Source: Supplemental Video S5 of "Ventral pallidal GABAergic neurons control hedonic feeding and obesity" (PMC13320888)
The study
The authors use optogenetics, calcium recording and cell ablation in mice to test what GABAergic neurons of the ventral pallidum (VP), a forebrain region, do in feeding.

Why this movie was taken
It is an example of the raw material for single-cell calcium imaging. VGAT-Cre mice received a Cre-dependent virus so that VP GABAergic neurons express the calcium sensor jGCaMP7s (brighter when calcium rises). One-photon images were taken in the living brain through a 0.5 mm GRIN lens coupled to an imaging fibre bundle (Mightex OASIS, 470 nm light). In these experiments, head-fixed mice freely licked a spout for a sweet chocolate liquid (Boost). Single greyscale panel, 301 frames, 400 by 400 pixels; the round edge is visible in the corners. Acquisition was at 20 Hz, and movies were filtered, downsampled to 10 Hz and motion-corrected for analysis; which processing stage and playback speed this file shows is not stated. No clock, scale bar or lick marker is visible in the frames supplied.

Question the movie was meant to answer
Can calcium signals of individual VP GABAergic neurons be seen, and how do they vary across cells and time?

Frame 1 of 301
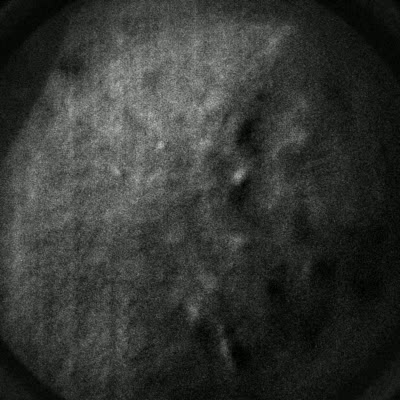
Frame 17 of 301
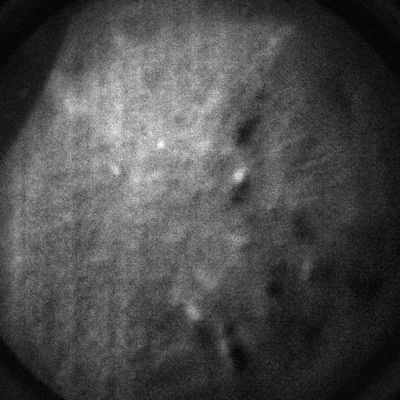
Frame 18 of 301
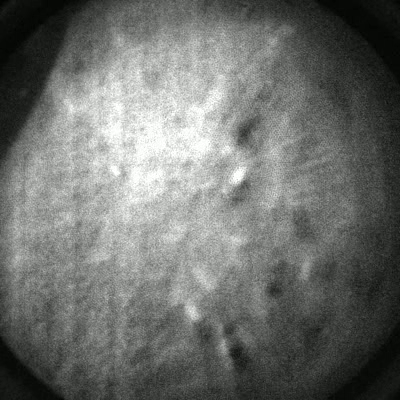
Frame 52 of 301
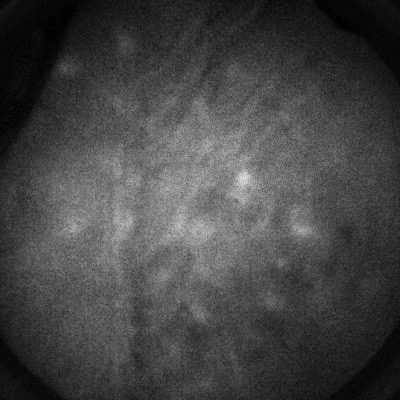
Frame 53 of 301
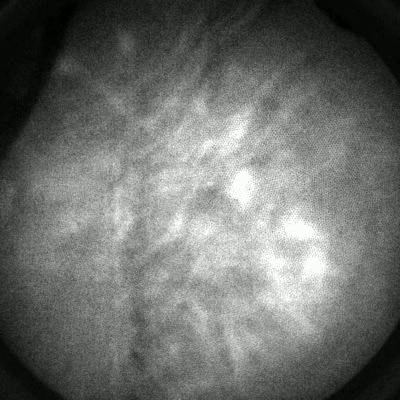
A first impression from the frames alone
A dark hollow is a cell site: the place that stays darker than its surroundings for long stretches is the place that later becomes the brightest cell. Seen: a compact dark hollow sits here at 1 to 18, near 138, and in sampled frames from 163 to 226. The same spot carries a bright soma-sized source at 62 to 103, and again at 237, 241, 249 and 275, within a few pixels by eye. Before frame 252 the hollow keeps its place, so the later sideways jump did not create it. A vessel could not turn into the brightest source. Inference: a labelled VP GABAergic neuron probably sits there, with fluorescence below its subtracted baseline when dark. If so, the movie may carry single-cell decreases as well as rises. This matters because, in other work, pallidal neurons often fire tonically and can pause. My notes called the late gaps shadows of displaced cells; this hollow is different because it sits at the cell's home position. A focus change that defocuses the cell is the main alternative.

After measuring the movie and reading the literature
Dark hollow is mostly a displaced cell's imprint
A dark spot that looked like a silenced nerve cell is mostly a fixed dark imprint lying where the cell appears when the image is shifted sideways, probably left by background subtraction, so it is not evidence that the cell turned its activity down.

The test that would decide this, a raw unsubtracted trace, cannot be run: only this processed-looking file exists. What follows is geometry that can be measured, and a cause that is inferred.

The dark hollow is real. A compact spot at x 274, y 289 is darker than its surroundings in frames 1-43 and about 108-233, and the same pixels later turn bright with fast, calcium-like rises at 44, 234 and 273. The first reader saw that correctly.

The inference needed the tissue to stay still before frame 252. It did not. With this site masked, the field occupies two positions about 12-15 pixels apart: A for most of the movie, B for about 29-37, 48-50, 235-237 and 252-301. The bright cell sits at x 264-268 in A and 274-278 in B, while the hollow in A sits at x 274-276. Of 176 dark frames, 153 fall in A, 14 in B and 9 in between. In 108-162 the hollow is dark in 53 of 55 frames and the cell's own position in none. In 76-85 the lit cell and the hollow lie side by side.

Other structures behave alike in part. Residual maps of A and B are anti-correlated at zero shift in all 15 epoch pairs, up to r = -0.71, against about zero for rotated or flipped controls. Away from this site, 19 of 36 hollows in A lie on a bright source of B, against 8 % by chance, and none on a bright source of A; 31 of 64 hollows in B lie on a source of A. So about half are explained this way and half are not. Subtraction of a fixed reference containing both positions would leave this pattern; that cause is untested, since the Methods read do not say how this file was subtracted.

Several measurements go against a simple story. The cell's own A position is also dark in 59 of 67 frames of 163-229, though the hollow's flank reaches it. The cell moves less than the field. Core and annulus are offset-like in only some epochs. In 29-37 the spot is dark with the tissue in B, 9 of 9 frames. A quiet cell compared with an average of its own bursts would look like this; a true pause would too.

The paper already reports lick-inhibited VP GABA neurons, 168 of 339. The nearest paper opened warns that background subtraction can create spurious negative deviations. What is left is a quality note: dark spots in this movie should not be read as inhibited cells without raw data.

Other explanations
A. True decrease below resting fluorescence. For: dark in 9 of 9 frames of 29-37 with the tissue in B, when the cell can be there; the cell's own A position is dark in 163-229. Against: 0 of 55 dark at that position in 108-162; 0 of 13 dark in B at 252-264; reference level unknown. About 7 % for 29-43; about 5 % for some part of 163-229. Untestable without raw data.

B. Ordinary quiet cell compared with an average containing its own bursts. For: 29-37 and 265-272 (5 of 8) are dark without A-state displacement. Against: needs an averaged reference, not documented; 252-264 is not dark. Most likely (about 65 %) for those short periods; may add to 163-229.

C. Defocus. For: field sharpness is low in 38-50 and 228-237, and the A/B change may include an axial part, not separable here. Against: no sharpness step at 43->44 or 233->235. About 5-8 % as main cause.

D. Vessel or absorber in the tissue. For: slopes below 1 in some epochs. Against: the hollow does not follow the tissue. About 3 %.

E. Dark surround from spatial filtering. For: the Methods use band-pass filtering; maps have weak negative 13-px autocorrelation. Against: no comparably bright neighbour in 120-226; too weak to give -0.71. About 5 %.

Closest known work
Nearest opened: PMC7815594 (opened in passages), which shows real negative deviations in calcium imaging of tonic cells and notes that background subtraction risks spurious negative deviations. Same: the warning. Differs: zebrafish data, no motion simulated.
PMC13320888 (source, opened): VP GABA cells with lick-related calcium decreases. Differs: extracted traces, not this hollow.
PMC11539354 (opened in passages): jGCaMP7s GRIN imaging in mouse VP, cells excited (29.8 and 36.6 %) or inhibited (24.5 and 29.4 %) by the two sucrose-paired odours. Same: region, sensor, decreases. Differs: odours, cells not selected as GABAergic; motion correction used and animals with excessive motion excluded.
PMC7318612 (opened in passages): motion in behaving mice causes apparent fluorescence decreases. Same class of error; differs: axial motion, two-photon.
Abstract openings only: PMC8116667 (subtraction in fibre-bundle endomicroscopy introduces motion artefacts), PMC7794503 (VP units decrease firing to threat cues).
Left as new: only the reading of this one file, a quality note on Video S5, not biology.

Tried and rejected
Fixed-region trace alone: looked like one cell switching between dark and bright, but mixes two image positions. Footprint match: best in B (0.90 at 235, 0.94 at 274), weaker in A (0.49-0.57 at 87 and 97). Single-landmark tracking: too noisy; replaced by whole-field registration. Focus metric: no step at the flips. Hollow-to-bright matching: above null at thresholds 0.15 and 0.20 (5 of 10 and 20 of 36 at 0.20); the run stopped at 0.25 because too few hollows remained. My earlier wording 'a field-wide rule' is withdrawn: about half of the hollows match. Not runnable: raw trace, calcium-insensitive label, lick alignment, axial shift.

